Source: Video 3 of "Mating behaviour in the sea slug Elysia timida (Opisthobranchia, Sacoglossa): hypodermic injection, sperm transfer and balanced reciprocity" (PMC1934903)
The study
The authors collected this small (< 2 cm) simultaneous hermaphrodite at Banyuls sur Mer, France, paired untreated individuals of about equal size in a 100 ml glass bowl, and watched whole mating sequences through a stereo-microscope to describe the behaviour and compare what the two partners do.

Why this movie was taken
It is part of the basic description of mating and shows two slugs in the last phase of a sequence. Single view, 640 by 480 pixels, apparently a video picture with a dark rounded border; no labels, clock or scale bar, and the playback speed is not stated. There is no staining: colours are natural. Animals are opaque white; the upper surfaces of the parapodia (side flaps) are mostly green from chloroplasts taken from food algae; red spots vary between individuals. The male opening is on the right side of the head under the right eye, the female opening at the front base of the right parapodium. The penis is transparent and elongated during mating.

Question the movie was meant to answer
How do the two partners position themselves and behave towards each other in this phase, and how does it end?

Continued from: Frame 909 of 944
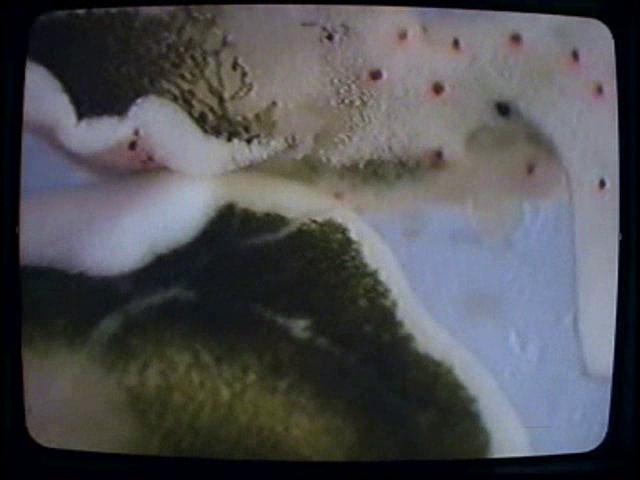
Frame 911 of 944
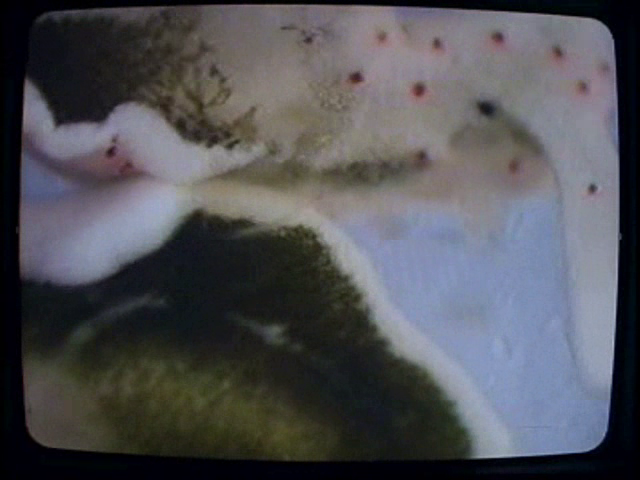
The slugs keep easing past each other in the same opposed directions, but only slightly, since most of the shift since the last frames is shared by both animals and comes from the camera. Beyond that common shift, the partner's parapodial rim and dorsal vessels slip a little farther back past the low red spot on the nearer slug's flank. This fits slow crawling, though it is close to the blur. The partner's pale outer face also seems to draw back a little from the chloroplast-rich inner surface, so the parapodium may still be unrolling.

The nearer slug's right rhinophore swings a little farther forward while its head spots keep their spacing, probably by uneven muscle contraction, and points into open water.

The translucent lobe beneath the right eye stays with the head and does not reach the partner. Its tip is less distinct, but so are nearby skin details, so softer focus rather than retraction probably explains this. Whether it is a penis remains unknown.

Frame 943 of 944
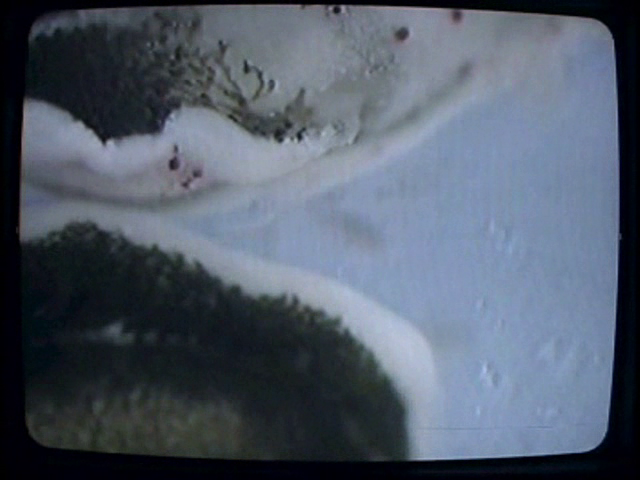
The pair is now parting: both slugs travel toward their own head ends, and a widening wedge of water opens between them. The partner's rim and vessel slip well past the nearer slug's spotted parapodial fold, faster in the later half. The two animals move oppositely relative to marks in the background, so both probably crawl, rather than one merely being left behind.

The nearer slug also turns its front end away. The line from fold to eye rotates by roughly 15° with almost no lengthening, which suggests uneven body-wall contraction. The partner's rolled outer face partly slides from view and partly unrolls, leaving a smooth rim.

The lobe beneath the nearer slug's right eye leaves the view with the head, still projecting and well clear of the partner, so if it is the penis, retraction had not finished when the bodies parted. Faint translucent lines near the wedge's apex are probably mucus. The flanks still nearly touch farther back. The mating thus ends in mutual, unhurried departure. A probable penis bridged the pair before release, but insertion, reciprocity and penis withdrawal were never directly seen.

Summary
The two hermaphroditic slugs lie head beside neck, facing opposite ways, an arrangement that brings their right sides together for possible reciprocal insemination. Time is given by frame number because playback speed is unknown. At frames 1–65 the bodies hold position while the rhinophores move. From about 65 to 565 one slug, the partner, does most of the withdrawing: its head spots end about a quarter closer to its own parapodia, while the nearer slug mainly pivots and shortens less. After a probable edit (565–567), the partner's neck stretches along the other's flank by 631, then bends away by 729. Posture therefore changes repeatedly during contact, probably through muscles working against internal fluid. By 797 the nearer slug appears to raise its head, and a clear, two-edged band, probably the partner's penis, bridges the partner's right-eye region and the nearer slug's parapodial base. Before 845 the partner begins to slide forward and the nearer slug swings its head away. From 845 to 943 both animals glide past each other, probably crawling, and water opens between them. Insertion, sperm transfer and penis withdrawal were not resolved.

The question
The movie answers partly. Positioning is fairly clear: heads lie side by side, snouts point in opposite directions, and the right eyes probably face each other (177, 295). Behaviour is slow and calm: the partner's neck shortens, stretches and turns, and rhinophores cross or touch (295–729), with no biting or violent recoil visible. The ending is also visible: the nearer slug lifts its head (by 797), the partner starts to slide off and the head swings clear (811–845), then both move away in opposite directions (to 943). Thus the nearer slug makes the first obvious release movement, the partner follows soon after, and departure is mutual. Probable penises are glimpsed, but insertion, reciprocity, timing of withdrawal and real duration remain unanswered, and the probable edit makes the sequence incomplete.

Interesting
1. Between 531 and 565 both heads shift together, with the nearer slug's moving slightly away from its own trunk. Joined genitals, mucus or crossed rhinophores could tether them; active extension is possible. Confidence is low to moderate. Side-view filming through glass, or fixing pairs in copula and sectioning them, would show any link.

2. Each slug shows a penis candidate. A transparent band runs from below the partner's right eye to the nearer slug's parapodial base (about 753–803), and a translucent lobe beneath the nearer slug's right eye is uncovered against the partner's rim, then travels away still projecting (881–935). If both are penises, transfer may have been reciprocal and retraction follows separation. Confidence is moderate for identity, low for reciprocity; mucus or skin folds could look similar. Continuous high-magnification filming of both right sides would test it.

3. Chloroplast-rich inner parapodial surfaces stay partly exposed during contact. The partner's right parapodium is rolled at its margin from frame 1, rolls farther before 845, and unrolls as the other's head clears (871–907). The exposure is clear; head pressure may add to the roll but cannot easily explain the part well behind the head. Spreading might give genital access or keep plastids lit. Comparing parapodial opening in mating and solitary slugs under different light, and pressing a parapodium gently with a probe, would separate these.

